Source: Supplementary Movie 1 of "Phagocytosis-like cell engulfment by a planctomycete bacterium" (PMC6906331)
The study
The authors describe a planctomycete bacterium from surface seawater collected in Palau, kept in culture together with other bacteria. They examine its cells by light, fluorescence and electron microscopy and analyse its genome.

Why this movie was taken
It is part of the basic description of the living cells and their behaviour on a solid substrate. It is a single-panel transmitted-light time-lapse with no fluorescent marker; no drug treatment is mentioned for it. By the general methods, cells were placed in glass-bottomed dishes of ESM seawater medium, incubated for 1–5 days and filmed on an inverted microscope. The culture is probably the xenic one, containing unidentified co-cultured bacteria, but this is not stated for this movie. Ca. Uab amorphum cells are flat, round or oval, and usually about 4–5 µm across (3.2–7.8 µm in the long axis). Playback is labelled 20×; no clock is printed and the frame interval is not given. Scale bar 10 µm.

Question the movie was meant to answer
Do the Ca. Uab amorphum cells change position or shape over time, and if so, how and how fast?

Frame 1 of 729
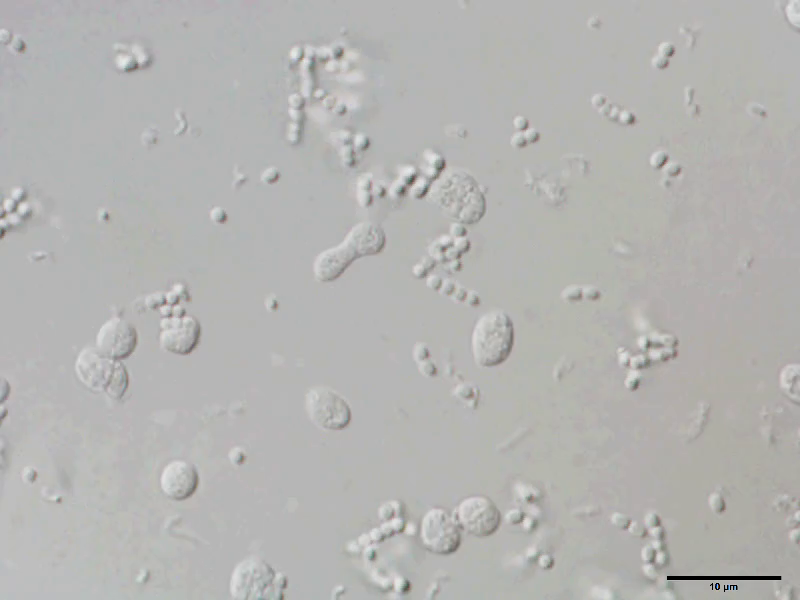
The large, granular cells are probably Ca. Uab amorphum, a planctomycete living among much smaller bacteria, seen here as single cocci about 1–1.5 µm across, chains and clusters. Those small cells are probably its co-cultured neighbours and potential food: published work on this organism describes it engulfing other bacteria. Most bacteria keep a fixed outline because a stiff wall resists turgor, and those that crawl usually do so without reshaping the cell. Planctomycetes have a Gram-negative-type envelope, often with a deeply infolded inner membrane, so the movie tests whether this envelope is pliable enough to deform and whether the cells travel over glass.

At the start, the large cells are mostly smooth rounds and ovals 3–5 µm across, with grainy interiors that could reflect membrane folds, inclusions or ingested material; transmitted light cannot separate these. One cell near the centre is a dumbbell about 8 µm long, two lobes joined by a broad waist. It may be dividing by fission, or a single cell stretching; whether the waist severs or recoils should help decide. Several large cells touch cocci, but contact alone shows neither adhesion nor uptake. Movement cannot be judged from one frame.

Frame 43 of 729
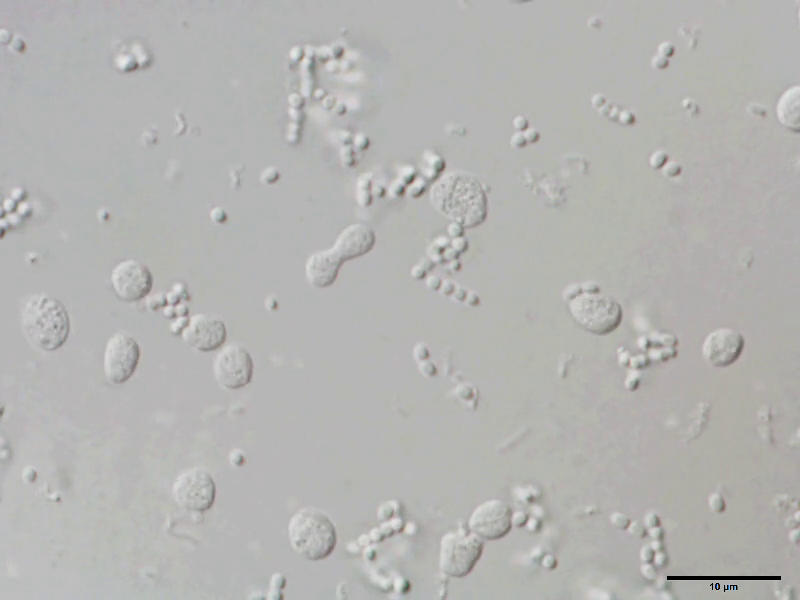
Many of the large cells are crawling over the glass under their own power. They travel in different directions while nearly all the cocci among them stay put, which rules out flow or stage drift. The fastest cover about 8–11 µm in 42 frames, roughly two cell lengths; with no frame interval, that can't be turned into a speed. Others, such as the cell wedged among cocci near the dumbbell, barely move. Retracting pili or adhesins moving along the envelope could drive this, but transmitted light shows neither.

The envelope also bends: in the left cluster, the two-lobed granular cell proves to be one folded cell, opening out between frames 19 and 29 into a single oval nearly 6 µm long as it parts from its smoother neighbour. A smooth oval that crawls in from outside the field passes close by. The dumbbell's waist has narrowed and its lobes rounded, favouring fission over stretching, though they remain joined.

One cell stays attached to a coccus cluster whose lower members shift with it, suggesting adhesion; another leaves its cocci behind. A third has reached a coccus pair, without visible uptake.

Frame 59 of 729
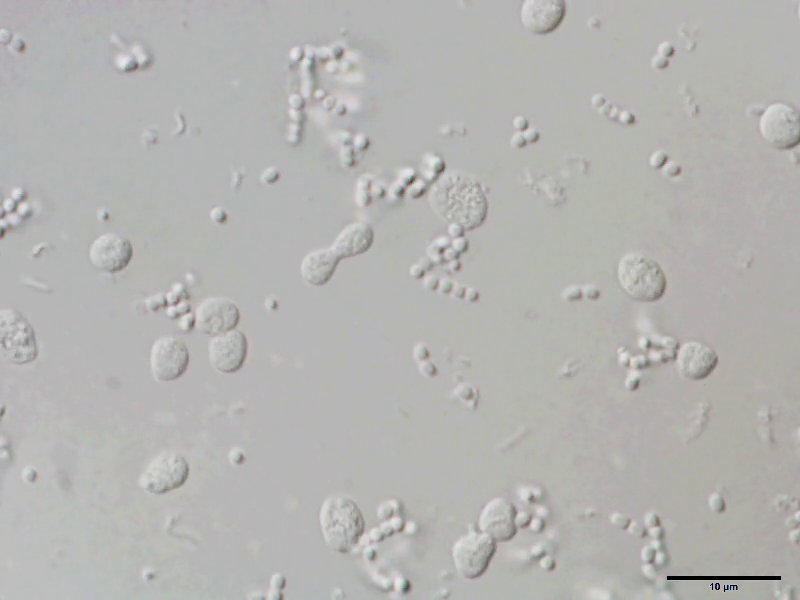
The large cells keep crawling independently at a steady pace, and contact with cocci has not led to visible uptake. The cell that had reached the coccus pair moves about 5 µm in 16 frames, close to the earlier fastest pace per frame, and leaves the pair behind on the glass. Contact is therefore reversible. Two other crawlers now touch coccus clusters, which gives fresh encounters to follow.

The envelope deforms during travel. The solitary cell in the lower left changes from nearly round to an oval with one end drawn out on its leading side, whereas the cell reaching the lower coccus cluster becomes oval across its path. Simple stretching along the direction of travel would not explain both; changing adhesion or pressure against the cocci could contribute, as could tilting of a flat cell. Two cells in the left cluster press together along a flattened contact, and they probably remain separate.

The dumbbell remains joined at its waist, so division is still unproven.

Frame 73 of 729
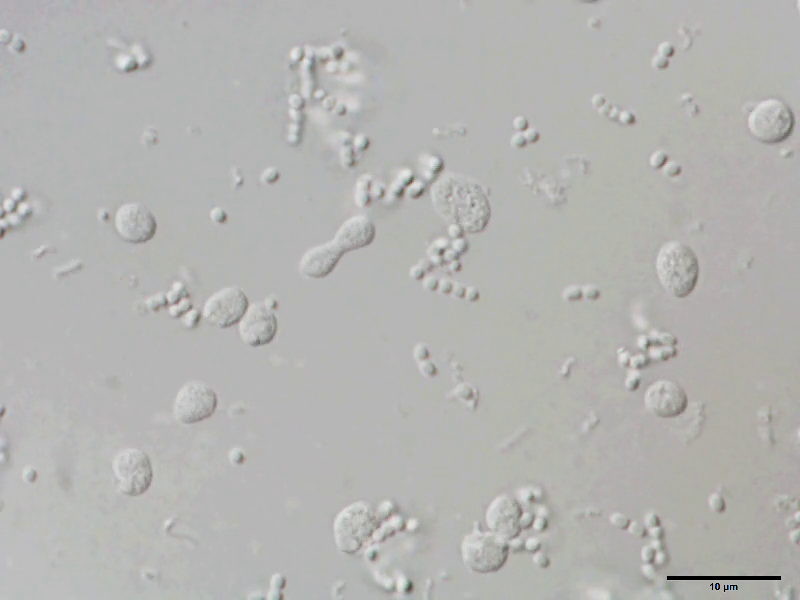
The envelope of a crawling cell can reshape quickly without pressing on a neighbour. The solitary lower-left cell draws in its pointed end within about five frames, becomes squarish, then keeps a notch in its margin as it moves. No coccus touches it, so uneven grip on the glass or force generated within the cell probably contributes. The notch could be a fold; no prey is visible in it, so it is not evidence of uptake.

In the left cluster, one cell swings around its partner while keeping contact, which suggests weak cell–cell adhesion, though coincident crawling could look similar. The third cell departs, covering about 4.5 µm in 14 frames, close to the earlier pace. The cell at the right-hand coccus cluster also leaves without visible uptake.

The dumbbell's waist is no narrower, and its lower lobe has lengthened again. This weakens my earlier leaning toward fission: its shape may be fluctuating, or division may have paused.

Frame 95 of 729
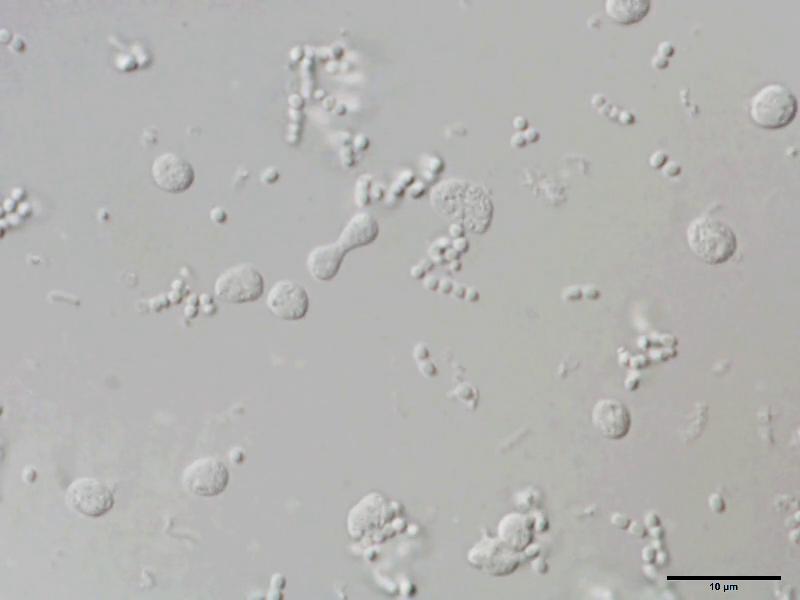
One *Uab* cell has crawled over a lone coccus, which resembles uptake but is probably only overlap. The right-hand member of the left pair reaches a coccus that has lain on the glass since the start; between frames 77 and 83 a cleft forms around it and it is covered. From about frame 87 a faint dark spot shows through the cell at the coccus's old position and stays there while the cell shifts, so the coccus is more likely under the envelope than carried inside. The organism is known to engulf bacteria, so a first infolding remains possible.

The same cell then draws out a point toward its partner and rounds up as a gap opens, as if a weak adhesion had let go. Cocci beside the partner shift after it, again suggesting stickiness.

The lower-left crawler loses its notch with no sign of prey, so that was probably a fold. Crawling continues at roughly 0.2–0.3 µm per frame, while the nearly stationary central cell becomes indented, so deformation does not require travel.

The dumbbell's waist is now a slimmer neck, which revives fission as a possibility, though it remains joined.

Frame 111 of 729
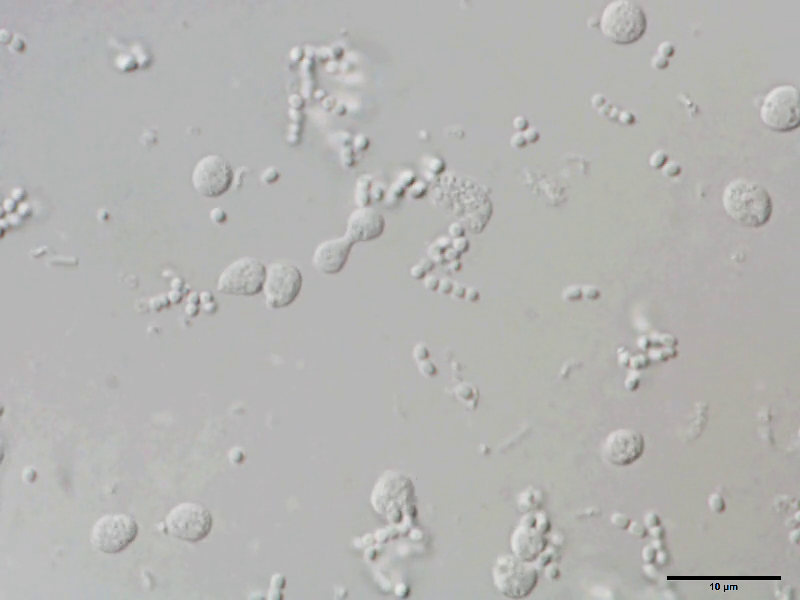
The *Uab* cell that had left the left cluster, now one of two lower-left crawlers, has moved over a loose strand that had been lying on the glass. The strand first touches its margin at frame 105, then lies partly beneath or against the cell. By 111 it is gone from the glass, leaving a small knob at the cell's edge. Probably the strand stuck to the envelope and was gathered up; engulfment is possible but not shown. The same cell leaves its neighbouring coccus behind, so attachment differs between objects.

The parted left pair comes back into flattened contact, while the partner draws out a point toward the cocci, as if anchored there. This makes earlier separation a release, not a lasting parting. In the lower cluster, the irregular cell rounds up as it slides off its neighbours, showing that deformation recovers.

The stationary central cell loses its smooth outline and looks ragged and granular while nearby cocci stay sharp. It may be flattening strongly or lysing. Crawling continues at up to about 0.3 µm per frame, and the dumbbell shifts slightly with its neck intact.

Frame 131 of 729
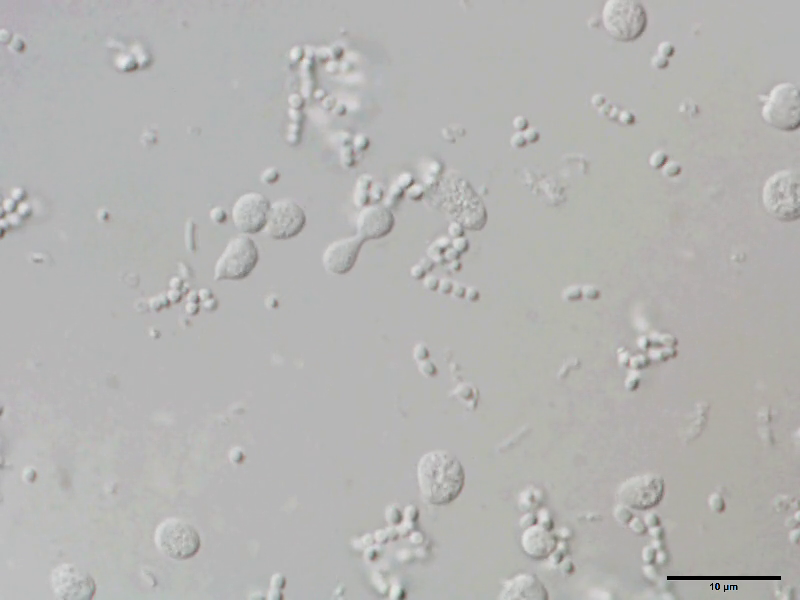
The coccus that the right-hand member of the left pair had covered is back on the glass exactly where it lay before, so the cell overran it without swallowing it. It emerges at the cell's lower margin, the cell is drawn into a teardrop pointing at it by frame 115, and within about four frames the cell rounds up and leaves it behind. The taut tip and quick recovery suggest an adhesive attachment stretching an elastic envelope until it let go.

The cell on the lower-middle coccus cluster does much the same, stretching, then detaching and rounding up with its cocci left behind. The freed left-pair cell meets another crawler, while its old partner keeps a point toward the cocci. The lower-left cell trails the end of its strand at 115, hides it by 117 and then stops over the spot, so the strand may be stuck beneath it or gathered in.

The ragged central cell changes from curved to oval without dispersing, which makes outright lysis less likely. The dumbbell's neck holds, and crawling continues at up to about 0.3 µm per frame.

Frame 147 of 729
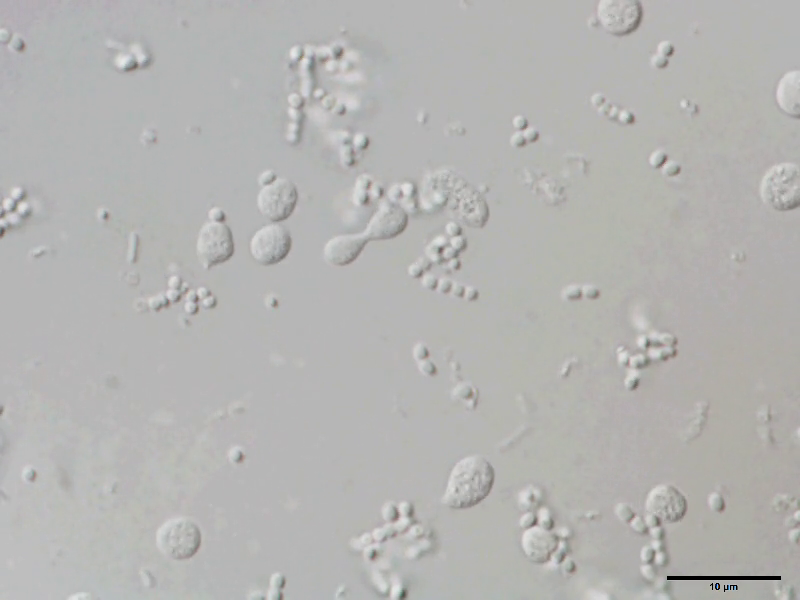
The *Uab* envelope is moulding itself around neighbours and recovering, still without clear uptake. The cell at the lower right drapes over its cocci, bending into an arch by frame 139, then slides about 2 µm away and rounds up by frame 142; the cocci remain outside. The lower-middle crawler grows a point at its rear as it advances about 2.5 µm. No coccus sits at that tip, so an attachment to the glass probably holds it back.

In the left cluster, the three cells briefly form a chain, then the pointed one breaks contact and shifts toward another coccus. Its point shortens while the old coccus cluster stays, consistent with a released anchor.

The ragged central cell bends back into a curve, strengthening the case for reversible deformation over lysis. A ring appears inside it: perhaps a vacuole, a membrane fold or a body seen through the cell. The dumbbell's lobes taper toward an intact neck as it rotates, suggesting tension from the crawling lobes, but division remains unproven.

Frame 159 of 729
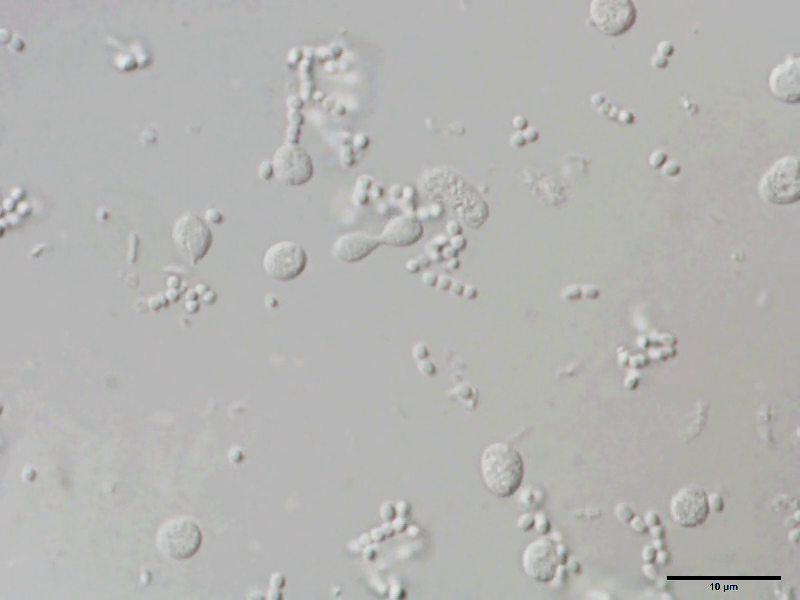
The crawling *Uab* cells again build up tension and let go. The lower-middle crawler still trails its rear point at frame 151, then loses it by 155 and becomes a smooth oval while advancing about 3 µm. This fits release of a trailing attachment and elastic recovery. Its margin now meets a loose strand, without visible uptake.

In the left cluster, the upper cell travels about 3 µm to the end of a coccus chain, while a coccus on its margin shifts less than 1 µm. The cell slides around this coccus rather than simply carrying it. Its lower neighbour departs and rounds up. The pointed cell grows a longer tip again, but the tip moves along with the body, so a fixed anchor is less likely than a dragging attachment or force from within.

The lower-right crawler swaps one coccus contact for another. A round lower-left cell stays put, so movement is not constant in every cell. The dumbbell swings flatter with its neck intact, leaving fission unresolved.

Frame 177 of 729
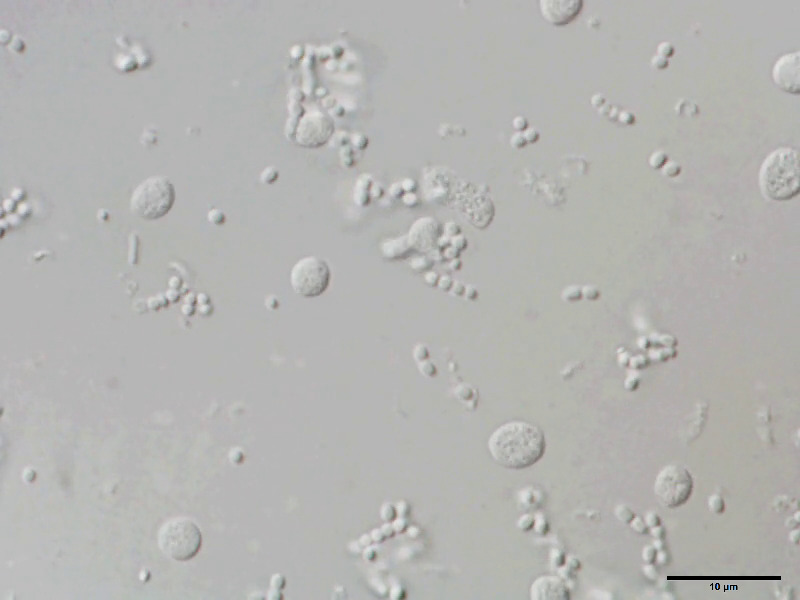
Crawling is intermittent in some *Uab* cells, and one is briefly held back by its tip. The pointed left-cluster cell thins its trailing tip while body and tip creep about 2 µm over 12 frames. Between frames 171 and 174 it loses the tip, rounds up and jumps nearly 2 µm. This strengthens the idea of a dragging attachment that resisted travel, then let go. Its former partner nearby sits almost still until 171, then covers about 2 µm by 177 with no visible tether, so motors or grip can probably switch on abruptly. At their fastest these steps reach about 0.7–0.85 µm per frame, two to three times the usual pace.

The upper cell leaves its coccus behind and squeezes along the chain, moulding against it without clear uptake. The strand beside the lower-middle cell disappears as that cell broadens; its fate is unclear.

The dumbbell shortens against cocci and its outer lobe brightens, as if that lobe were tipping up off the glass, so fission is unresolved. The ragged central cell now has a broken outline, making lysis plausible again.

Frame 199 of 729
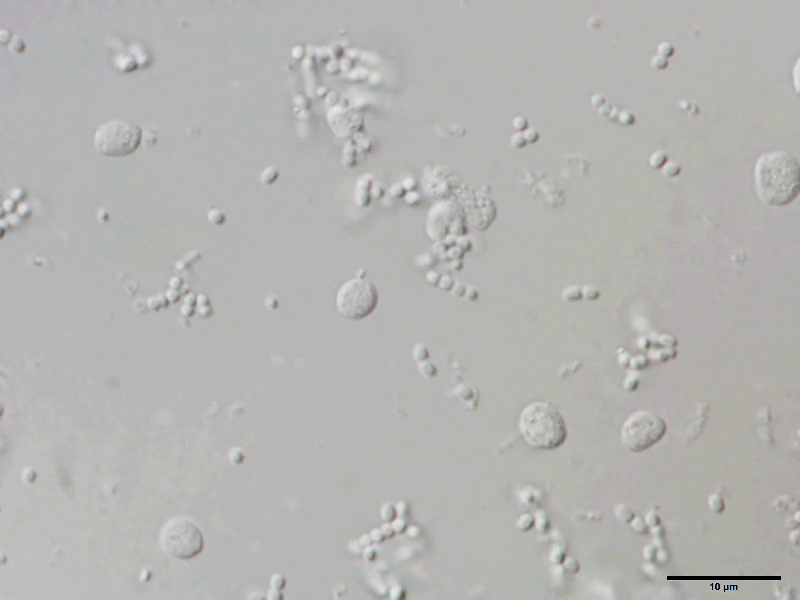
The *Uab* cells go on crawling without recognisable prey uptake, and loose material is mostly passed over or left behind. The lower-middle cell advances nearly 3 µm, and a faint strand appears behind it by frame 199; this is probably the strand that vanished earlier, passed beneath rather than engulfed. The upper-left cell stretches into an oval and covers about 6 µm in 22 frames, skirting a particle that hardly moves.

The left-middle cell gains a small knob on its rear margin between frames 195 and 199. That is abrupt for budding, so a stuck or previously hidden body is likelier.

The cell in the coccus chain squeezes sideways about 3 µm; the vacated chain slips out of focus, as if it had been propped or held by the cell.

The dumbbell's outer lobe blurs from frame 179 while its partner stays sharp, shrinks toward it and is gone by about 191; one rounded cell then wedges between the cocci and ragged cell. The lobe therefore probably lost its hold on the glass and was drawn back in, although separation out of focus remains possible. The ragged cell stays coarse but undispersed, leaving lysis uncertain.

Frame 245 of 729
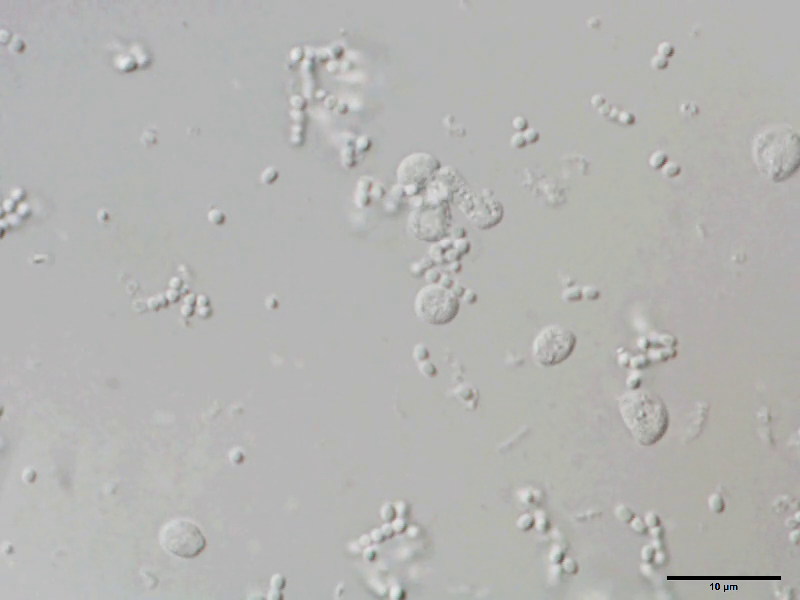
The *Uab* cells crawl independently and can meet without sticking for long. The lower-middle and lower-right crawlers touch by frame 217, slide past each other and have separated by 227, each staying whole. They head opposite ways at similar rates (about 9 and 11 µm over 46 frames), so each must generate its own traction.

The smaller of this pair draws a strand along with it from about frame 229, on a small knob at its margin; the strand lags behind the cell at 245 but has moved several micrometres with it. This fits sticky attachment to the envelope rather than engulfment.

Cocci do sometimes coincide with a halt. The left-middle cell covers about 7 µm, reaches a coccus chain by 230 and hardly moves afterwards. Adhesion, obstruction or paused motility could explain this; uptake is not visible. The former chain cell travels nearly 8 µm into the central cluster, moulding around cocci that become trapped between cells. The ragged cell now looks stretched, and crowding hides whether the dumbbell divided. The lower-left cell stays put with no coccus touching it, so stopping does not require contact.

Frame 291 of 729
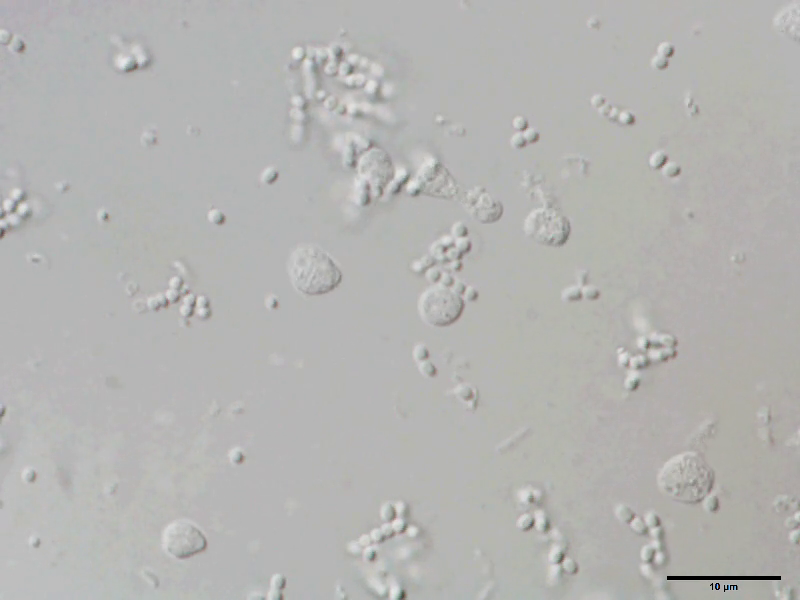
The ragged *Uab* cell is being drawn into two parts. After frame 260 its granular middle thins, and by 291 a tapering upper lobe joins a small, coarse lower lobe by little more than a point. Both lobes stay nearly in place while the upper neighbour crawls about 4 µm away, with cocci bridging the gap. Pull through these sticky contacts may help, but fission, tearing of a damaged cell or two cells parting would look alike. The departing upper neighbour moulds itself among cocci, and the adjoining coccus mat tilts into focus, so the cell can push loose neighbours.

The lower neighbour, probably the former dumbbell, leaves with an irregular, pointed outline, then rounds up between frames 268 and 276. It ends about 11 µm away as one oval of about 5.7 × 4.5 µm, far larger than either dumbbell lobe, and no spare cell is left behind. The dumbbell therefore probably fell back into a single cell instead of dividing.

The smaller crawler pulls its trailing strand against its rear by 253; by 257 both tail and strand are gone from view. Uptake, carriage underneath or loss from focus are all possible. Two cells stay put, so stopping remains cell-specific.

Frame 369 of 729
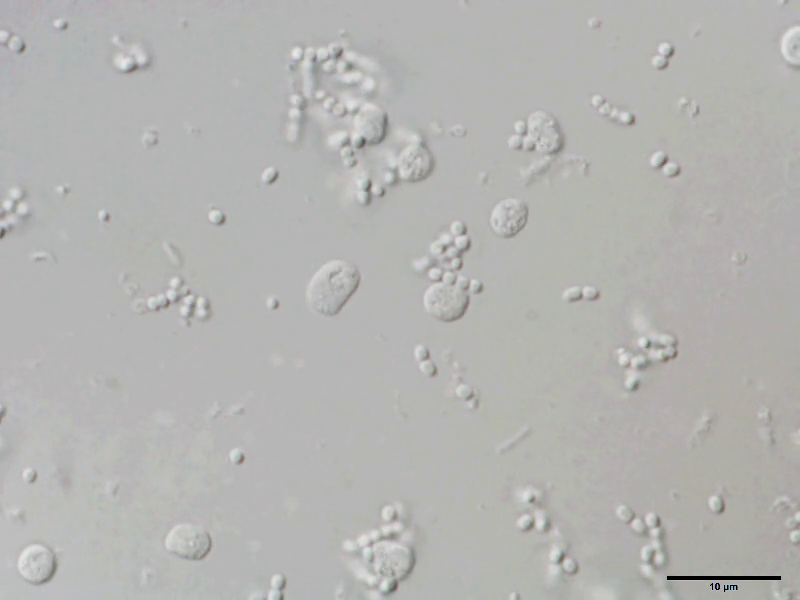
The ragged *Uab* cell has come apart into two intact bodies. A thicker, continuous bridge joins its lobes by frame 317, then thins to a thread by 343–356 as the lower lobe moves outward. The thread fails between 361 and 365; by 369 both lobes have rounded up at about 3 µm and sprung or crawled apart, their centres moving from roughly 6 to 9.5 µm. Both products stay compact, so lysis now looks unlikely. This matches published division in this species, whose opposite ends crawl apart on a surface until a thin connecting thread breaks (PMC11481906); parting of two fused cells is now less likely.

The right-hand crawler tows loose strands for several micrometres to a coccus trio, then stays there moulding against it from about 343; the cocci remain outside. The left-central cell develops an oblique crease, then a pit, probably an envelope fold.

At the far lower left, a newcomer touches a loose round body about 1 µm across at 353. The body shifts ahead of the cell and vanishes between 363 and 365. That is abrupt for engulfment, so it probably came free or slipped underneath.

